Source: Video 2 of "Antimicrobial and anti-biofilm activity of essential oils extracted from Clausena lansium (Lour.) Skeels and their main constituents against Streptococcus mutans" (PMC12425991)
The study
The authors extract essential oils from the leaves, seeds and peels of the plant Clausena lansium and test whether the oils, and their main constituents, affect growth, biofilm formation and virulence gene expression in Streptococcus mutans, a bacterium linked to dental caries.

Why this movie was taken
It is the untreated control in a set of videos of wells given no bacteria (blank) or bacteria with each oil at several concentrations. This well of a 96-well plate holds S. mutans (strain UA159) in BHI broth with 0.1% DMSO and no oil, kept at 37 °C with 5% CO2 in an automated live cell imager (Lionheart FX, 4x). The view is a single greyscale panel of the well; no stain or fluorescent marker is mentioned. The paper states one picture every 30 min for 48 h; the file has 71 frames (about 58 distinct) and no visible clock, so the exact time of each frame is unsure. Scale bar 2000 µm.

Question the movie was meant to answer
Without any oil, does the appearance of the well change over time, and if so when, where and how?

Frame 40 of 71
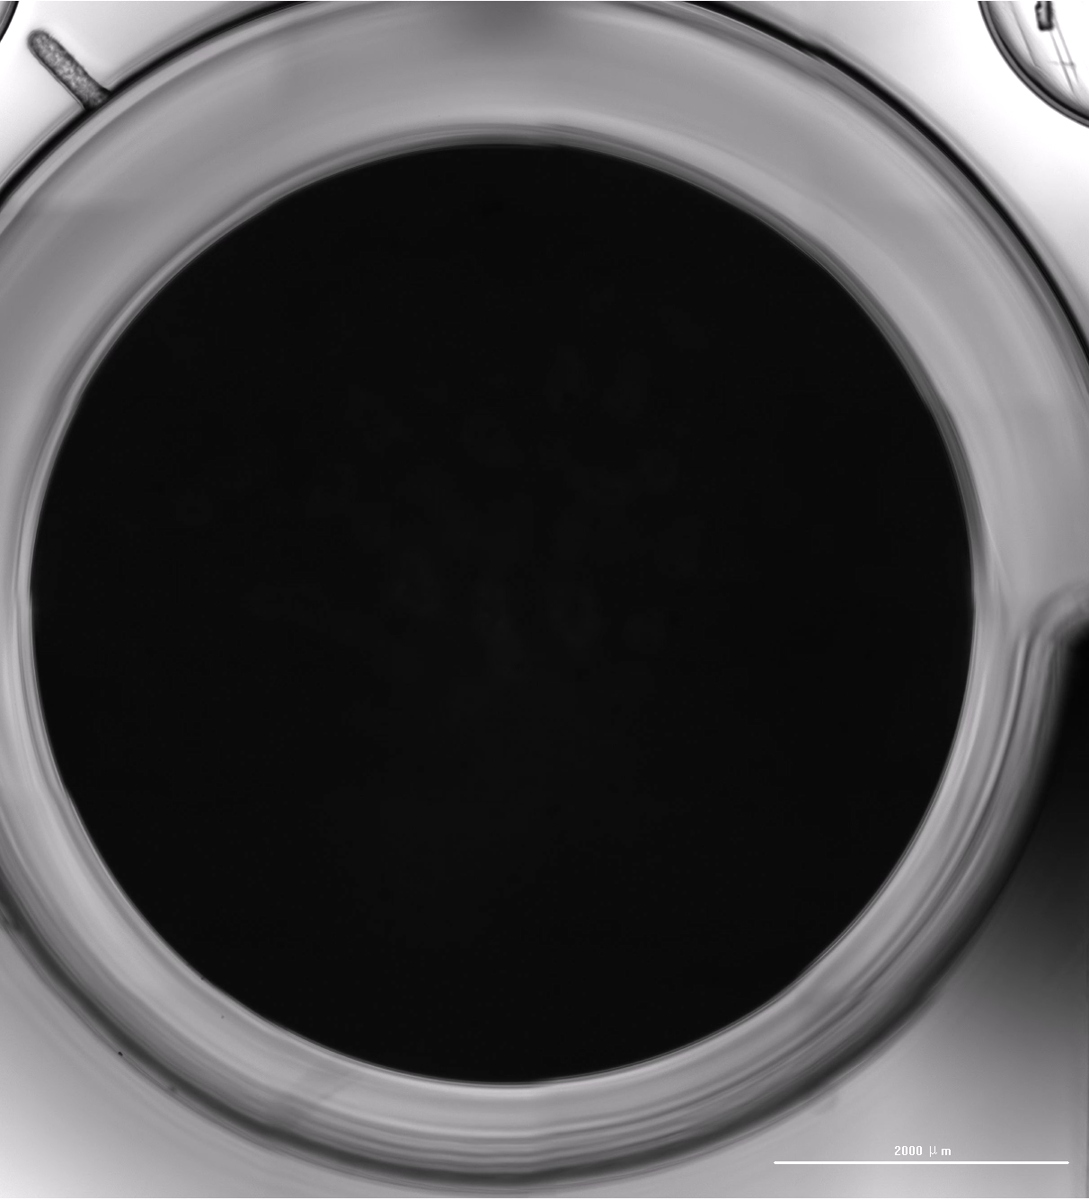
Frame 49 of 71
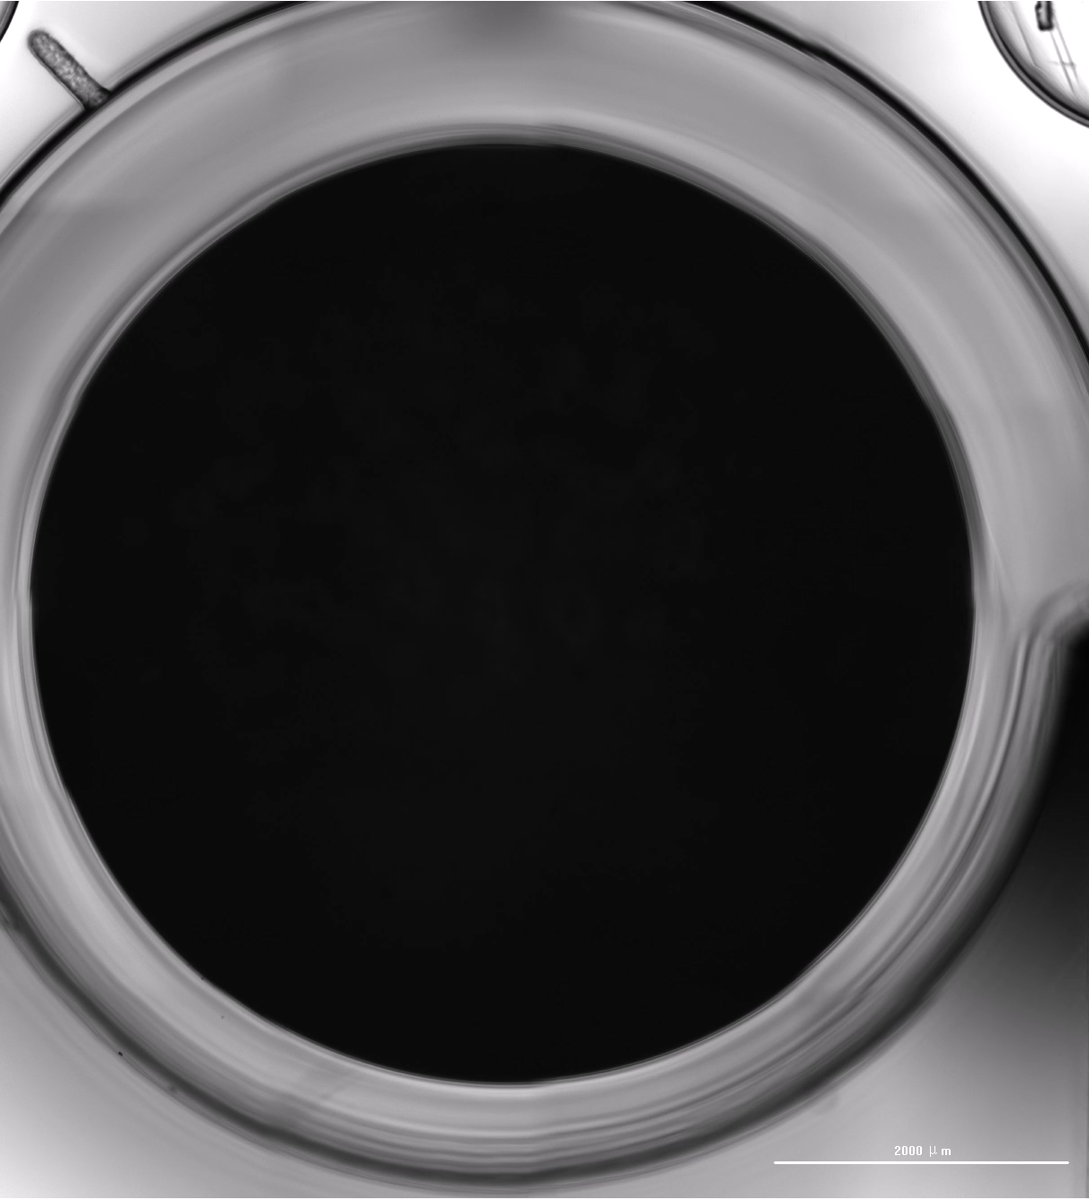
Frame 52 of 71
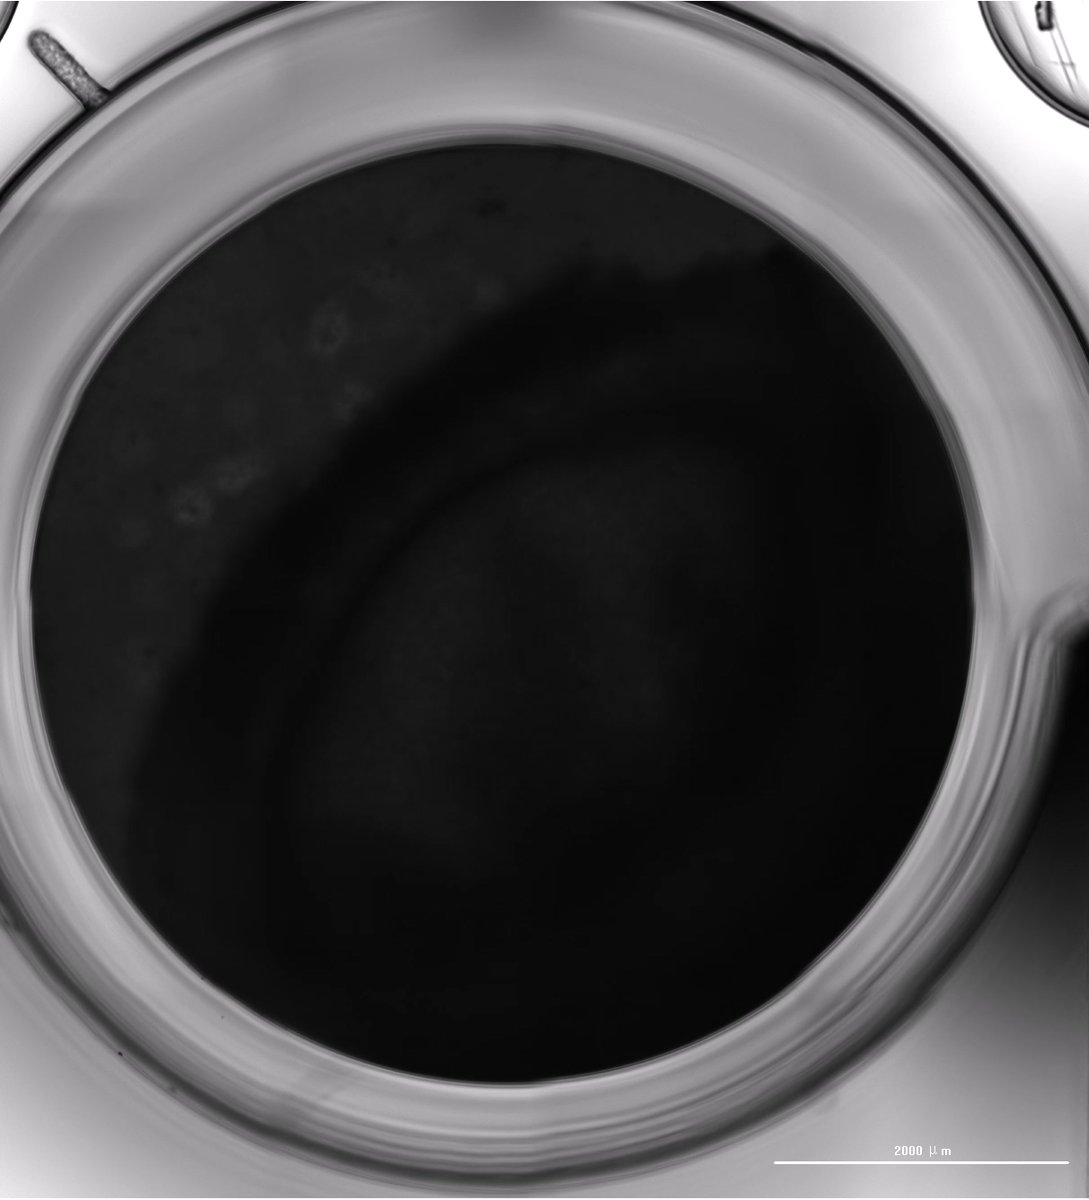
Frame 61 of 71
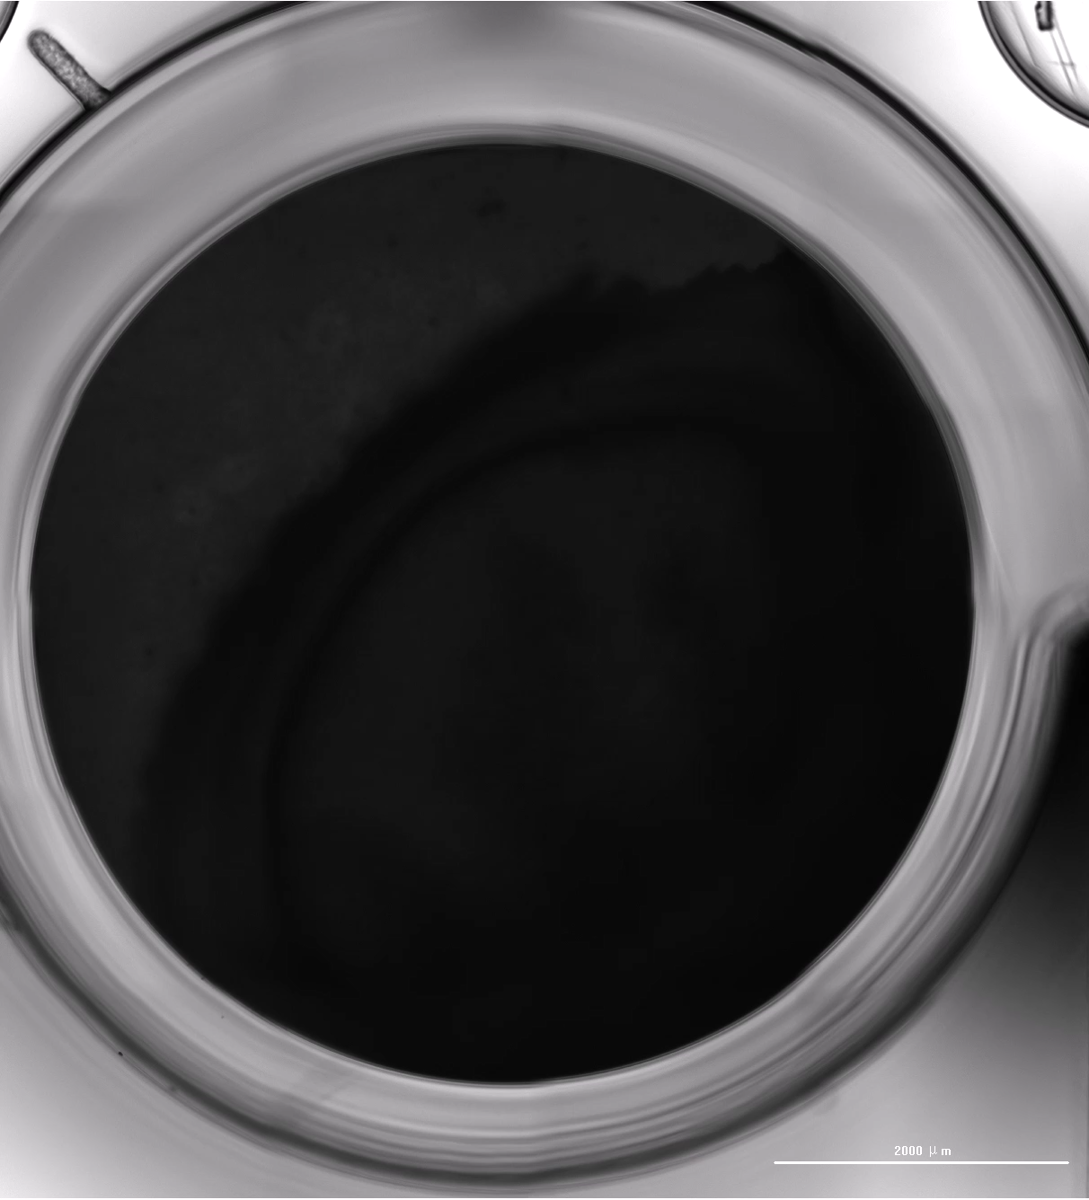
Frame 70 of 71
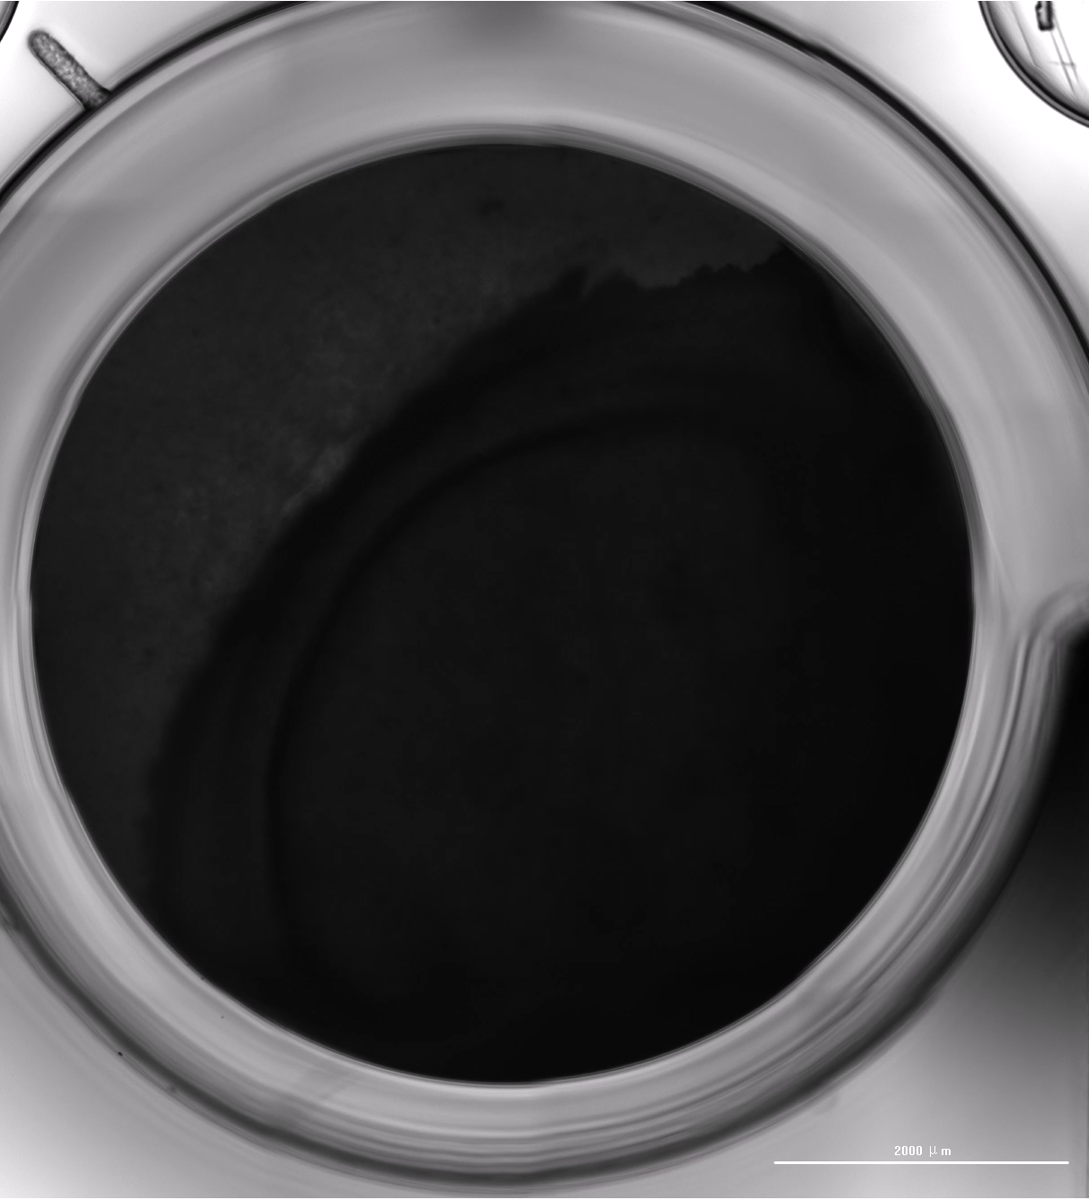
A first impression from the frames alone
A dark S. mutans layer gives way as one cohesive sheet after many unchanged hours. Seen: the well is near black and almost unchanged through frame 49. By frame 50 (earlier notes), and clearly in frame 51, about a third lightens roughly threefold beside a dark mass with a sharp, ragged edge, while the plastic outside is unchanged. Far-side darkening suggests displacement rather than dispersal. Known: loose sediment of a non-motile coccus would be expected to smear, and division or death cannot act this abruptly. Inference: the cells hold each other more strongly than whatever lies below. The margin bulges toward the nearby wall, so it may be the former perimeter of a disc that let go of the wall, rather than a tear across the middle. Such detachment from an untreated control would also affect endpoint biofilm staining, because washing could remove a loosened sheet. The background does not mention sucrose, so what supplies the cohesion is open.

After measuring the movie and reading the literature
Bacterial layer slips off as one sheet
In one untreated well, the dense layer made by the tooth-decay bacterium Streptococcus mutans came away from one side between two frames, shifted across the well as what looks like a coherent sheet with a torn edge, then slid partly back, while a faint pattern beneath or behind it stayed in place.

This is one event in one well, and three questions cannot be answered from the movie: what triggered it, at which plane the layer failed, and how often it happens.

The untreated well darkens as S. mutans grows and stays nearly black for many frames. Between frames 49 and 50 the upper-left side brightens 2.9-fold while the lower-right side darkens, and the plastic outside does not change. About 36% of the well is exposed behind a ragged margin. The observation is real: the plastic, patch pattern and speck stay put, so it is not a splice or lamp change.

The first reader missed two things. First, the dark mass moves both ways. Its margin creeps on by about 10 px, then jumps back by about 104 px, roughly 0.7 mm, between frames 51 and 52, blurring as it does so and sharper again by frame 71. One notch in the margin remains recognisable about 0.5 mm from where it started, which favours a coherent sheet over smearing sediment. Against this, margin roughness correlates only 0.54-0.64 across the return, and the notch template also scores 0.84 in a frame without an edge. The sheet deforms, and cohesion rests mainly on one landmark.

Second, something stays behind. Bright patches in the exposed zone match the earlier pattern at near-zero displacement (r about 0.6; displaced controls 0.13 +/- 0.10), and the median exposed pixel passes only 0.39 of the starting light. An adherent film that stayed behind would explain both, placing the weak plane inside the biofilm, but turbid broth may account for some of the loss and no side view exists.

From frame 38 the layer brightens by one or two grey levels, finally at upper left while the lower-right edge dims. This hints at loosening first. A jolt as final trigger remains possible; other wells show no obvious common jump, but that test has low power. The former-perimeter idea is undecided (margin radius 1.45 well radii).

None of five other videos repeats it, though none has a comparable layer, and the replicate untreated well in Figure 2 is uniformly black at 48 h. The paper reports only coverage at 6 h. Figure 2 thus does not show what happened in the video well, and the rinsed XTT assay could lose such a sheet; that is inference.

Nearest opened paper: PMC9431626 reports untreated S. mutans biofilm shedding a nonadherent fraction. New here is only the direct view of one large piece slipping and sliding back. Sucrose-free films are described as loose, which fits weak adhesion but not strong cohesion. I rate it a single new case of a known kind.

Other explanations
Loose or weakly consolidated sediment shifted by a jolt (about 15%). For: 1 of 2 untreated wells; no motion log; weak adhesion expected in BHI without sucrose; modest roughness correlation over the return. Against: the margin moves both ways with a recognisable notch; no obvious common jump at frame 50 in Videos 1, 5, 8, 10, 11, but those wells lack a comparable layer and hold attached colonies, so this test has low power. A jolt acting on a cohesive sheet is compatible with the best explanation.
Air-liquid pellicle or wall skin slipping (about 6%). For: defocus at frames 52-60. Against: sharp in the floor focal plane at frames 50 and 71.
Gas bubble or drying front (about 3%). For: smooth arcs inside the dark mass. Against: ragged margin, no bubble rim, no drying in the blank well.
Splice, refocus or lamp change (under 2%). Against: plastic ring grey constant, speck and patch pattern unmoved, brightening one-sided.
Dispersal or death (under 2%). Against: change within one frame and the far side darkens; Videos 8 and 11 show aggregates fading over many frames.

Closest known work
Nearest, opened: PMC9431626 (keyword passages). S. mutans biofilms separated into adherent and nonadherent fractions at 1 and 5 days; the nonadherent fraction contains material that had been attached and came off without treatment. Same: untreated detachment leaving an adherent part. Differs: days, fractions rather than imaging. What is left as new: direct time-lapse of one large piece slipping and sliding back, in one well.
PMC12542736 (opened): methylation mutant with fragile biofilm, one cross-section lifting off hydroxyapatite. Same: lifting. Differs: mutant, fixed time point, wild type robust.
PMC13101519 (opened): without sucrose, wild type forms a loose thin biofilm, adhesion force reported 4.5- to 7-fold lower. Explains weak adhesion; speaks against strong cohesion.
PMC7325245 and PMC7798451 (opened): real-time S. mutans biofilm, and direct imaging of microtiter wells; no untreated detachment found in the keyword passages.
PMC5556044 (abstract only): induced 'spontaneous exfoliation' by betaine plus sugar alcohol. 
PMC7687742 (abstract only): detachment by sulfated vizantin plus rotation.
Sloughing of mature biofilm in general is established knowledge.

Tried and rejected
Repeated or spliced frames: only 36 and 67 are repeats; the event is not a splice.
Plate-motion test in other wells: no obvious common jump at frame 50, but low power (attached colonies, stitching jitter of a few px). Registration of plastic in the main movie returned exactly 0 at every frame and was not relied on.
Automatic tracking of the floor speck failed; only the visual check in a check is used.
Template tracking of a plain margin stretch was ambiguous; notch score has a high baseline (0.84 in frame 49).
Exact rigid motion: rejected; shifts differ along the margin and roughness correlation falls to 0.54-0.64 at the return.
Mass balance: not possible, the black layer is near the detector floor.
Not run, tool calls exhausted: the remaining five videos, and a time calibration against the Figure 2 panels.

